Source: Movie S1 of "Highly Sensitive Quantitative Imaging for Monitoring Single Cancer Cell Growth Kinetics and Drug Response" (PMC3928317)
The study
The authors use spatial light interference microscopy (SLIM), a label-free quantitative phase method, to follow the dry mass and area of small clusters of MCF-7 cells, an estrogen receptor-positive human breast cancer line, in culture.

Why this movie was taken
It shows the full scanned field for the three conditions side by side. Left, Veh (control vehicle); middle, E2 (10 nM estradiol); right, E2+ICI (10 nM estradiol, with 1 µM of the estrogen receptor antagonist ICI 182,780 added after 10 h in E2). There is no fluorescent marker; the signal is optical phase, from which dry mass density is calculated. The colours are a display map, with no colour bar visible in the frames seen. Each panel is 1.55 × 1.16 mm, stitched from 4 × 4 tiles (10× objective) and scanned every 30 min; the label says 90 hours in total. Debris may be present in the medium. No running clock or scale bar is visible in the frames seen.

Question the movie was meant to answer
How do the cells and clusters in each condition change over time, and do the three conditions differ?

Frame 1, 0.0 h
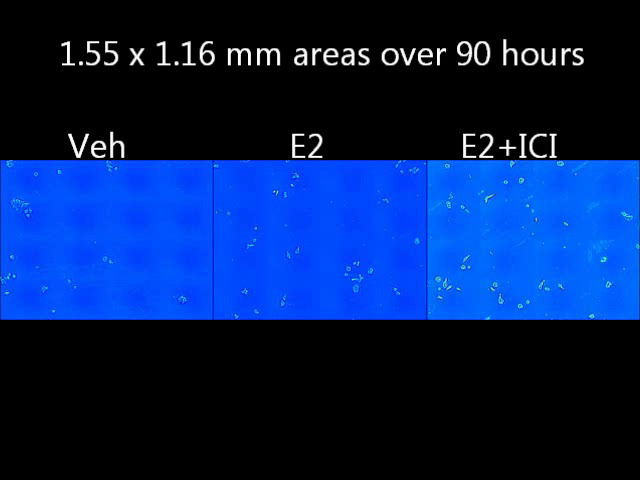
MCF-7 breast cancer cells sit on the dish as scattered compact bodies covering only about 3% of the vehicle and E2 fields, so each population has ample room to grow. These are epithelial cells whose proliferation depends largely on estrogen. From other work, estradiol binds estrogen receptor alpha in the nucleus, and the receptor then drives genes such as MYC and cyclin D1 that push cells from G1 into S phase. ICI 182,780 (fulvestrant) competes for the receptor and sends it for degradation, so it should remove that drive. Because phase delay scales with dry mass, mainly protein, the movie can test whether hormone makes cells build mass and divide, and whether blocking the receptor stops this.

Many outlines are too large to be one cell: the lumpy body at the vehicle field's lower right is about 60 µm across, and the upper-left vehicle group is larger still, so they are small clusters held together by cell contacts. Others are elongated, especially in the E2+ICI field; probably they differ in how far they have attached and spread. The E2+ICI field appears to start with more bodies than vehicle, though some may be floating, so growth must be judged against each field's own start. Its higher background also means that its brighter cells need not be heavier. If the clock starts with E2 addition, these cells have not yet met ICI.

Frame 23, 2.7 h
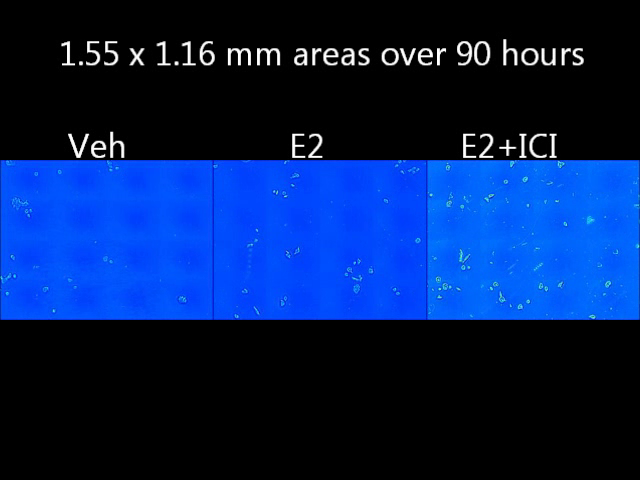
The cells are remodelling their shape and attachment, not yet multiplying: no field shows a clear division or a lasting gain in cell number. In the E2+ICI field, a small spindle-shaped cell becomes compact by about 1.4 h, and a longer cell lower down draws in to a rounder outline by about 2.2 h. Actin and adhesion turnover probably lets them retract and re-spread. Rounding before mitosis is possible, but no daughters appear. The E2 cells make only small shifts, and the vehicle cells hardly change.

This lack of growth says little about hormone response. In other MCF-7 work, estrogen receptor target genes respond within hours, but S-phase entry takes much longer. If the clock starts with E2 addition, ICI is still absent, so these shape changes are not a drug effect.

Several bright bodies in the E2+ICI field vanish between 0.5 and 0.9 h, probably loose cells or debris, so my earlier impression of its higher starting cell number was partly inflated.

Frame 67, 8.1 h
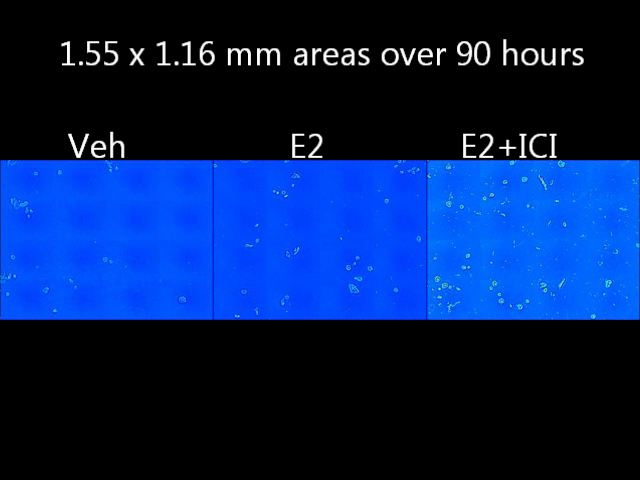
Cells in all three fields are still settling and reshaping rather than proliferating; the outlined area in the vehicle and E2 fields has not risen since the start. In the E2+ICI field, a spindle above a small round pair keeps its full length until about 6.2 h, then is compact at the next scan and stays a single body to 8.1 h. That favours sudden retraction, probably through actomyosin contraction and loss of trailing adhesions, over mitotic rounding, which in cultured cells usually resolves in about an hour.

In the E2 field, two small touching bodies at the far lower right pull together into one round body between 5.4 and 6.7 h, and their footprint shrinks by about a third. Cells gaining contact probably compact through E-cadherin adhesion and cortical contraction, so fewer outlines here means aggregation, not loss. The largest body of the lower-right group broadens while its neighbours shift. Vehicle clusters largely hold their places. None of this separates the conditions: ICI is probably still absent, and hormone-driven S-phase entry would only be starting.

The E2+ICI field also collects debris: a branched strand lands among the lower-left cells by about 3.5 h, a long rod lands in the upper part by about 4 h, and fine particles build up, so some shapes I earlier counted as cells may be debris.

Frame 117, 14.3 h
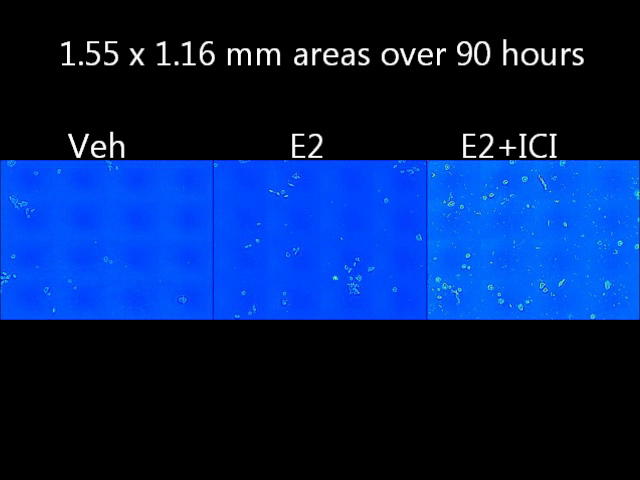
The E2 clusters are now spreading and rearranging into looser, more irregular groups. In the lower-right group, the large body opens into a ragged cluster from about 10 h, and a neighbour draws in above it. Since 8.1 h the outlined area rises by about a fifth in the E2 field and by less than a tenth in vehicle. Most of this is probably flattening: cells that were stacked or rounded re-spread, because one ragged cluster accounts for much of it and no mother can be followed into two daughters. The upper group's rounded cells also flatten into elongated shapes, and a small piece separates from the elongated body at lower left.

A bright, out-of-focus body appears on bare surface beside the lower-right group only at 14.3 h. With no parent at that spot, it is more probably something arriving from the medium than a cell rounding for mitosis.

Vehicle clusters largely stay put, so estradiol may be promoting spreading, though cell density and chance could explain this too.

If the clock starts with E2, ICI was added around 10 h. The E2+ICI cells show no abrupt shape change or loss, as expected: in other MCF-7 work the receptor is still only about 40% lower after 6 h of fulvestrant (PMC3617152), and effects on growth take longer. The branched strand shifts among the lower-left cells at 9 to 10 h without changing them, as loose debris would.

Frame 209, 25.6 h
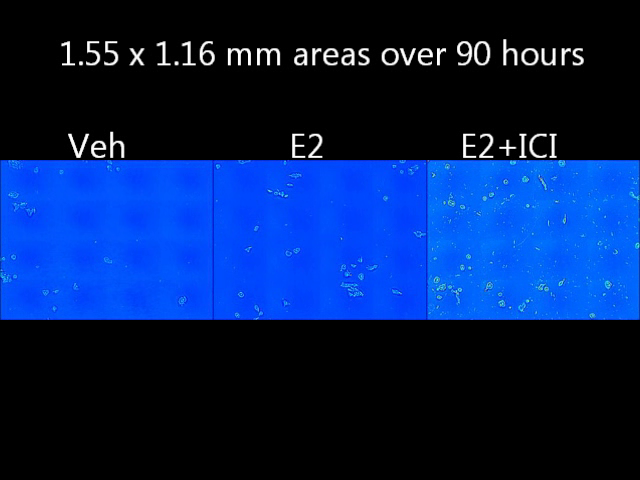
The E2 cells keep spreading and migrating, and the ragged body in their lower-right group has flattened into a broader patch ringed by separate bodies. The body near the right edge and one at the far lower right also become longer and more irregular. At lower left a spindle forms by about 15.5 h and draws in to a compact shape by about 25 h, so its elongation was temporary. Actin-driven protrusion alternating with contraction fits all of these. A small piece also leaves the patch and joins the neighbours above it by about 15.5 h. The bright body that arrived at 14.3 h sits as a ring about 40 µm across to 16.0 h and is gone by 16.5 h, leaving nothing; a loose cell clump that settled and detached fits better than mitosis.

Vehicle cells are not static: the largest upper-left cluster rounds up and separates from its neighbours by about 22 h, a lower cluster sheds a small piece by about 20 h, and the mid-field pair comes into contact. Since the start, outlined area is up by about a third in E2 but only about a tenth in vehicle, an early difference that spreading alone could produce.

ICI has probably been present for about 15 h, yet E2+ICI cells still remodel: one stays round to 20.0 h, then elongates by 25.6 h. Probable receptor loss has therefore not visibly stopped motility. A round body moves steadily downward between 14.3 and 20 h, probably loosely attached or floating.

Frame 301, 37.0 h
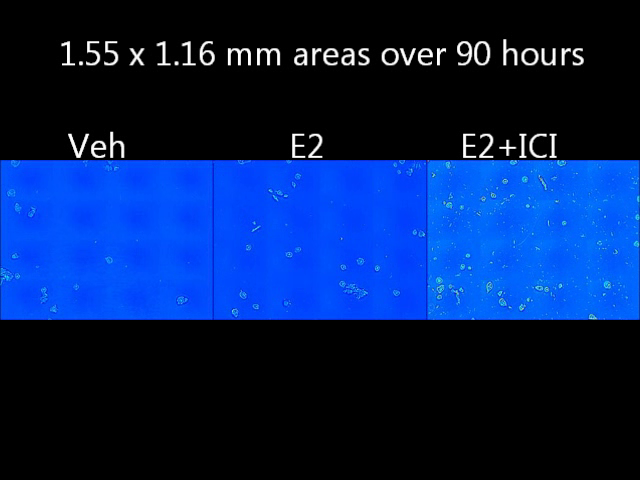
The E2 cells are shifting from spreading back to more compact shapes, and some are consolidating into an island. Around the lower-right patch, two spindle-shaped bodies become rounder by 33.2 h, and a neighbour still separate at 33.2 h has joined the patch by 35.1 h. MCF-7 cells express E-cadherin, which could hold such contacts together. An elongated body farther left shows that compaction is not universal. Total outlined area stays flat in both E2 and vehicle, so this is rearrangement without measurable net expansion.

Near the right edge, the irregular E2 body resolves into two rounded bodies by 31.3 h that persist to 37.0 h. It already looked lobed before separating, so a small group coming apart is at least as likely as division.

Vehicle cells split and rearrange locally, but some are lost: of two small round bodies at upper left, one vanishes between scans at about 27 h and the other at about 32 h, with no neighbour near enough to join. They probably detached, through failed adhesion or death. A third small body at lower middle moves down into contact with the cluster beneath it by 34 h.

In E2+ICI, two spindles right of centre each become round within about one scan, near 29.5 and 32 h, and stay single. Such abrupt shortening without daughters fits release of trailing adhesions. Probable receptor loss thus brings no widespread cell death, but a proliferation difference remains unproven.

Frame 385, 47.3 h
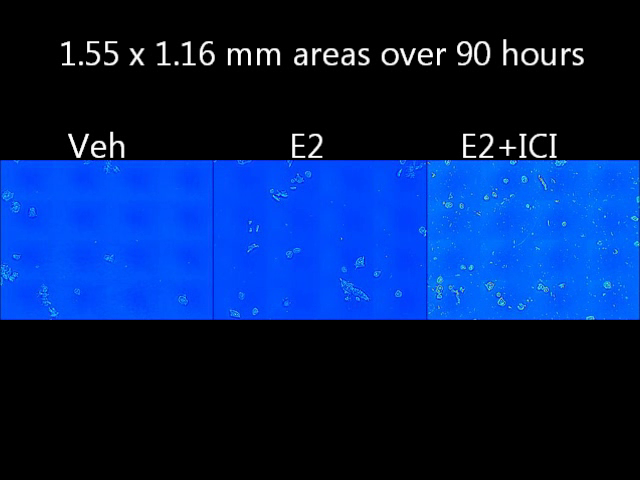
The vehicle and E2 clusters now begin a lasting expansion: outlined area rises by about a fifth in vehicle and a quarter in E2 since 37.0 h, after staying flat for the previous half-day. Growth and division inside the clusters probably contribute, because the left-edge vehicle group and the E2 patch both enlarge, though spreading adds area too.

Individual events are less telling. In the E2 upper group, the new rounded outline is not a daughter: a bright, out-of-focus body is in transit at 42.9 h, lands beside the pair by 43.4 h and is a focused round body by 43.9 h, so a floating clump has settled and attached. Next to it, a wedge-shaped body resolves into a small round one and a short rod. At mid-left, the long spindle separates into two pieces from about 40 h, beside a third small body that was already there; division or two end-to-end cells parting both fit. The body above the lower-right patch broadens and becomes angular, so it is spreading.

The pair at the right edge closes up into one irregular body by 40.4 h, partly at the border, so it no longer supports the division I suggested.

Vehicle clusters at lower left link into a chain by 43.9 h, so clustering does not require added estradiol. In E2+ICI, most bodies persist compactly; one of three neighbours moves down after 42.9 h and touches the smallest by 43.9 h, so it has joined it rather than been lost.

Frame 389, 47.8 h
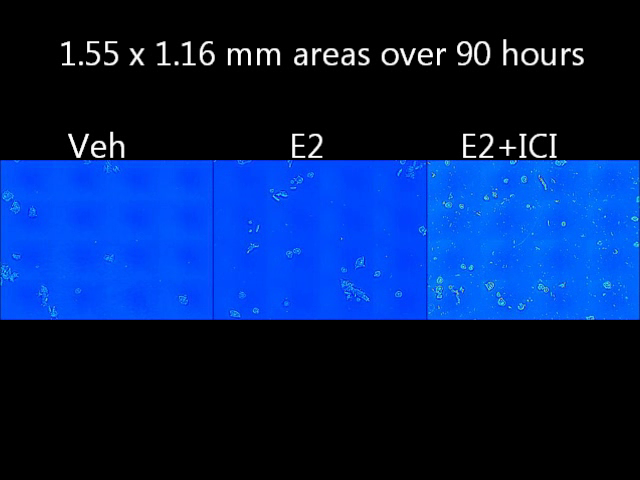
The cells mostly hold their positions over this half hour, and I see no division or loss in any condition. That is expected: MCF-7 cells typically take a day or more per cycle, so so short an interval samples only their adhesion and shape dynamics.

In the vehicle field, the lower-left chain loosens, with a gap opening above its lowest cells by 47.7 h. Its contacts were probably still weak, or the cells are pulling apart as they migrate, so I would not call that chain a stable cluster.

In the E2 field, the three small mid-left bodies, each about the size of one cell, remain separate, and one looks rounder. Their persistence is compatible with two of them having come from division of the earlier spindle, but does not prove it. The lower-right patch stays together.

The E2+ICI bodies keep their compact outlines, with no sign of acute death. This interval adds no evidence for a growth difference between conditions.

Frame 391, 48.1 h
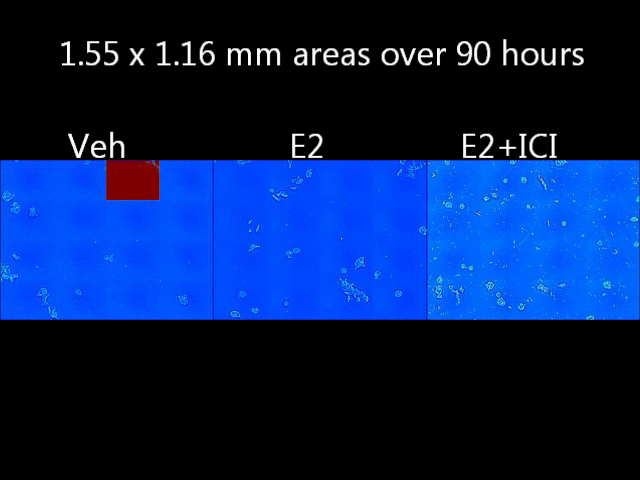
The cells keep adjusting their shape and contacts, with no division, loss or growth visible in any condition over this short interval. In the vehicle field, the upper part of the lower-left chain now has a rounder, clearer outline, with a narrow extension toward the cells below. At roughly 60 µm across it is a small cluster, too large for a single cell rounding into mitosis; its outer cells are probably drawing their edges in while still attached, which fits the weak contacts I noted.

In the E2 field, the elongated body below the three small mid-left bodies shortens into a more compact, wedge-like shape, probably by actomyosin contraction. Those three and the lower-right patch persist. The E2+ICI cells hold their places, with no sign of acute death.

The uniform saturated block over the upper vehicle cells fills exactly one stitched tile, so it is a failed phase measurement, not a mass surge or cell death; the fate of those cells is unreadable here.

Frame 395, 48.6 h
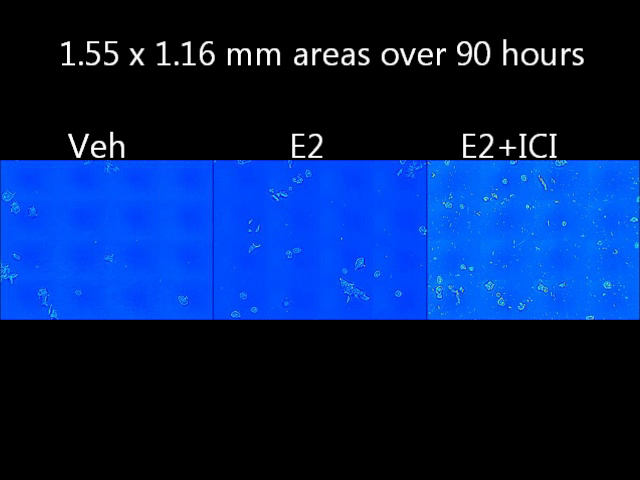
The vehicle cells hidden by the failed tile are still attached as a small, ragged group at the top edge, so that failure coincided with no obvious cell loss. Elsewhere the cells are again mainly remodelling their edges, with no clear division or detachment in any condition. The mid-field vehicle group becomes somewhat more compact and angular.

In the E2 field, the wedge-shaped body below the mid-left trio narrows, with a tail on one side and a forked extension on the other. It is probably rebalancing actin-driven protrusion against contraction, so its earlier compaction was not a commitment to mitosis.

The three small mid-left bodies still lie apart with bare surface between them. They are therefore separate small cells rather than the margins of one spread cell, although their origin, by division or by cells parting, stays open.

The E2+ICI cells hold their places, so the conditions still do not separate.

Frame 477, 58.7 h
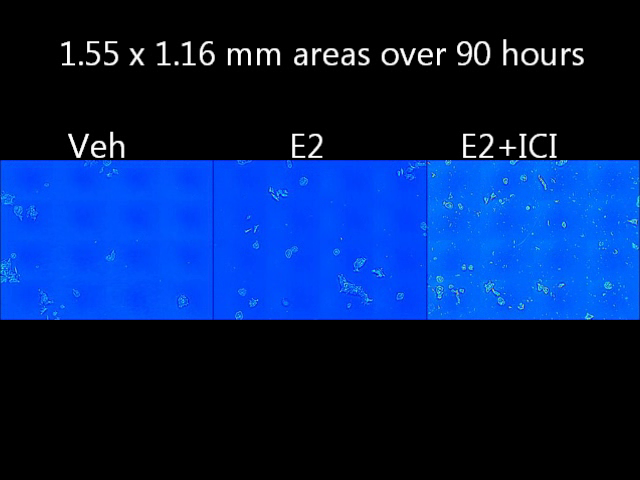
The islands keep enlarging while they regroup: since 48.6 h outlined area rises by about a fifth in vehicle and a tenth in E2, with the left-edge vehicle group among the main contributors. Division inside these multicellular groups probably contributes, alongside spreading, although no single division can be followed.

In the E2 field, the rounded body to the right of the angular one turns ragged by 50.3 h, then stretches into a broader, lobed body by 58.7 h. Its angular neighbour becomes more irregular, then smoother and oval from 57.0 h. The patch releases a small body from its lower edge by about 50.5 h, which stays alive-looking and changes shape beside it. In the upper group, one rounded body joins the compact cluster by about 54 h, and the last two close up until only one outline remains, so fewer outlines here means contact, not death.

Vehicle groups also aggregate: a small body approaches the left-edge group and two upper-left clusters come together, while the lower chain breaks up. A small body appears on bare surface above the upper-left clusters by 54 h, probably having settled from the medium.

In E2+ICI, after probably two days of antagonist, a compact cluster in the lower part becomes star-shaped by about 54 h and links toward the small body beside it by about 57.5 h, while a nearby round pair stays unchanged. Estrogen receptor blockade thus has not stopped remodelling, and responses differ between neighbours.

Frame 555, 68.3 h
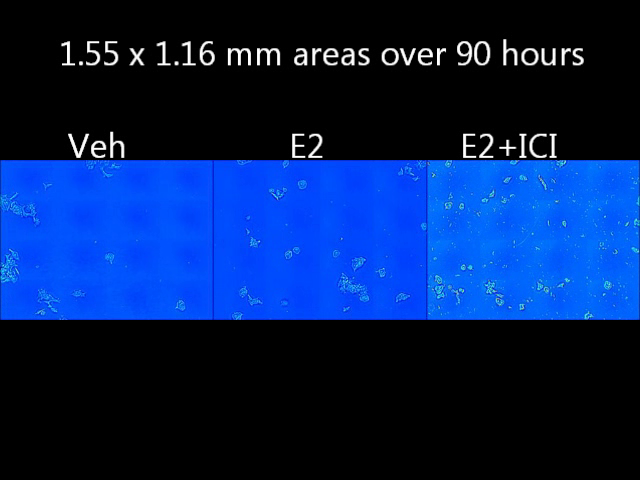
The vehicle islands are both merging and growing: outlined area rises by about a quarter since 58.7 h, more than joining alone should add, and the left-edge island becomes fuller and more crowded. Proliferation is therefore probable even without added estradiol, although no mitosis is resolved. The left-edge cluster and its two upper-left neighbours join into a ragged band by about 62 h and stay connected as it lengthens, probably through migration and cadherin contacts. Above them, a small compact body opens into a pointed, V-shaped cell, so the cell that settled there is viable enough to spread.

In the E2 field, area rises by about a tenth. Two touching mid-field bodies separate by 61.9 h and stay apart; both are probably small clusters, so this is loosened contact rather than division. One of the small mid-left cells rounds up and joins the body below it by about 66 h. A rounded cluster near the lower right elongates by about 65 h, while one beside the patch rounds up.

In E2+ICI, the star-shaped cluster extends its arms again by 61.9 h and keeps them, so its narrowing was reversible. A bright round body creeps downward, then slides much farther after 65.1 h, suggesting a weakly attached or floating cell. Most other bodies persist with little enlargement, consistent with blockade restraining growth rather than killing cells, but not proof of it.

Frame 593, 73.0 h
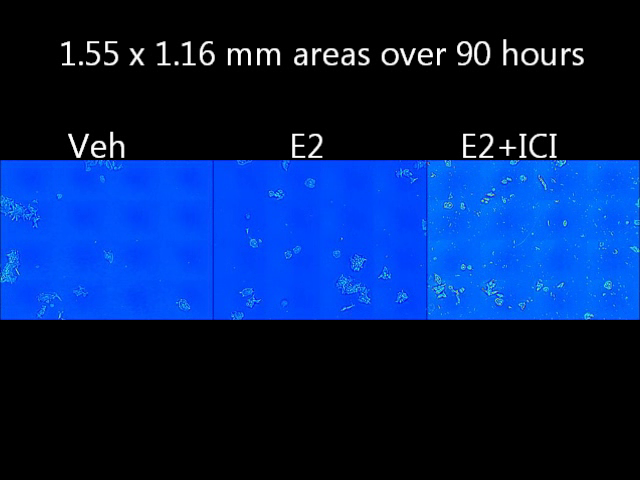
Vehicle and E2 islands continue to enlarge, by about a tenth or slightly more in under 5 h, and one E2+ICI neighbourhood gains outlines. Left of centre in its upper half, a compact body elongates at about 69.5 h and reads as three short bodies by 71.3 h, and its spindle-shaped neighbour releases a small round one by 72.2 h. Three bodies from one within two hours is too fast for successive divisions, so a small multicellular clump is probably coming apart, though an earlier unseen division could have supplied cells. Other work shows that the receptor, nearly absent 12 h after ICI, can become detectable again under continued ICI (PMC3476977), so some escape is conceivable. The star-shaped cluster and the round pair below persist.

In the E2 field, the rounded body right of the patch extends corners and is triangular by 71.4 h, while the mid-left one stretches and then rounds by 73.0 h. The cluster above the patch becomes rounder and more lobed. The small body released earlier from the patch stretches into a thin spindle by about 70 h, so this is a live, motile cell rather than debris.

In vehicle, the top-edge group pushes out a bulb on a stalk by 71.3 h and has released it as a separate small cluster by 73.0 h. The V-shaped cell retracts to a small body by 69.9 h and drifts toward the left-hand band, so its spreading was transient.

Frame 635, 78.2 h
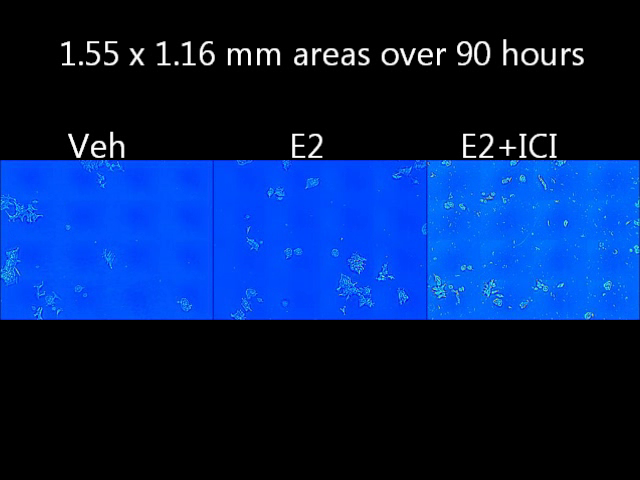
Estradiol-treated islands are growing quickly while exchanging compact and spread states: outlined area rises by nearly a fifth in about 5 h, and vehicle by about a seventh. Much of the E2 rise comes from the patch and the cluster above it, which show more internal cell outlines, so proliferation probably contributes. The triangular body right of the patch rises into a narrow peak by about 74 h, then ends with several arms, probably as protrusion and contraction alternate. The upper single cluster becomes pointed from about 77 h. The upper-right group draws out into a spindle-like strand, while its small satellite flattens and dims but stays separate beneath it.

In E2+ICI, the short bodies left of centre change shape continually, and another round one separates at about 76 h. About five remain at 78.2 h where two lay before 69 h, so the gain in outlines is lasting, whether from dispersal or division. The round pair persists.

The small vehicle body does not join the left-hand band: it jumps about 0.1 mm between consecutive scans near 77 h. Single MCF-7 cells elsewhere crawl at roughly 1 to 16 µm/h depending on substrate (PMC8584475), so it is loosely attached or floating. The band itself loosens. A separate lower body rounds up by 78.2 h, but at about 50 µm it is too large for one mitotic cell; a small round companion beside it is nearer single-cell size.

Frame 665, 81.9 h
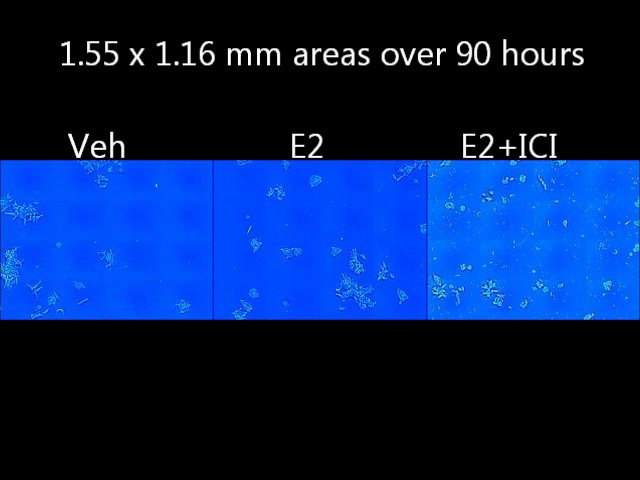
Islands in the vehicle and E2 fields each expand by about a tenth in under 4 h, too quickly to be growth alone, so spreading is adding to it; no single division can be followed. In the vehicle field, the lower left-edge group closes up into a rounder, denser-looking island, probably through cadherin contacts and contraction, with added cells likely. The branched cells beside the bottom group pull away and spread into thin arms. The body to their right stays one angular cluster, while its small round companion stretches into a rod from about 81.4 h, so this cell-sized body is alive and spreading. The small free body moves down abruptly between 78.8 and 79.4 h, then slowly, again suggesting weak attachment.

In the E2 field, the two round mid-field clusters come into contact from about 80.6 h as the left one stretches toward its partner. The round cluster to their right grows corners, and the cluster above the patch lengthens and becomes ragged, so its compact form was reversible.

In E2+ICI, the round pair and the lower clusters persist. Prolonged antagonist exposure thus still permits survival, without proving growth arrest.

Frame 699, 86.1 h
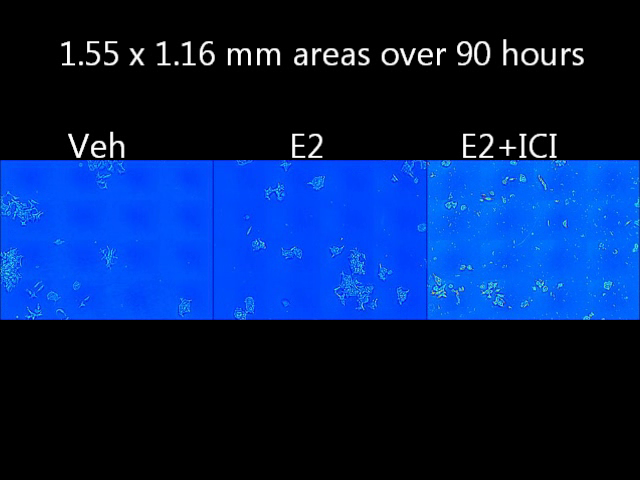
The E2 cells are loosening some contacts while tightening others. In the upper-right group, the trailing end of the strand pulls free by about 83.2 h and stays separate as a small spindle, while the flat satellite beneath the group rounds up and becomes conspicuous from about 84 h. The spindle probably broke weak adhesions by migrating; the satellite changed shape rather than being newly born. The ragged cluster right of the patch shortens, and the small cell beside it moves back against it. The pointed cluster below retracts by 84.0 h, then re-spreads into a broader, lobed shape. Actin-driven protrusion alternating with contraction fits both.

In the vehicle field, the free body comes to rest, flattens from about 84 h and is elongated by 86.1 h, so a previously loose cell or small clump has re-attached and is viable. The rod beside the angular lower cluster resolves into two touching cells by about 84.1 h. It began as one small round body, so this is the best division candidate I can follow, although two cells that had been stacked would look similar. The mid-field branched group lengthens from about 84.7 h, and the left-edge islands stay together and enlarge.

The E2+ICI round pair and lower clusters persist, so blockade remains compatible with survival. Outlined area still rises in vehicle and E2, but area mixes growth with spreading; integrated dry mass would be needed to separate them.

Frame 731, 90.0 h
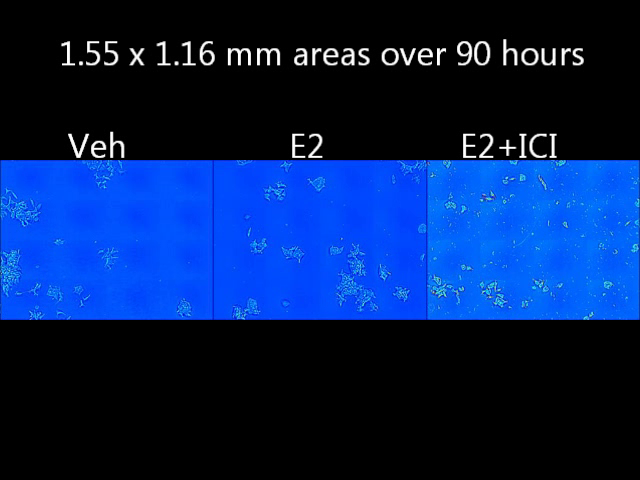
The E2 cells finish by loosening their islands while still gaining area. The cluster above the lower-right patch lengthens clearly from 88.0 h, with an upper lobe joined to the lower one by a narrow waist, probably as its outer cells migrate outward while cadherin contacts hold. The cluster at lower right becomes star-shaped with many internal outlines, while the spiky upper single cluster draws in to a smoother outline by 90.0 h, again fitting protrusion alternating with contraction.

In the vehicle field, a lobe comes off the lower cluster by 88.0 h and lies back against it by about 89.5 h, while the separate spindles beside it link end to end and reach the same cluster. The small group that had left the top-edge island is rejoined to it by about 89 h. The mid-field group opens its arms.

The E2+ICI round pair and lower clusters barely change, so after probably about 80 h of antagonist many cells remain attached. This fits growth restraint without widespread killing. Over the whole movie, remodelling and clustering occur in every condition, but outlined area reaches about 3.4 times its start in vehicle and 3.5 times in E2, against about 1.9 times for the E2+ICI groups I could follow apart from debris. Area is not mass, so dry mass normalised to each field's start is still needed to establish an estradiol response and its block by ICI.

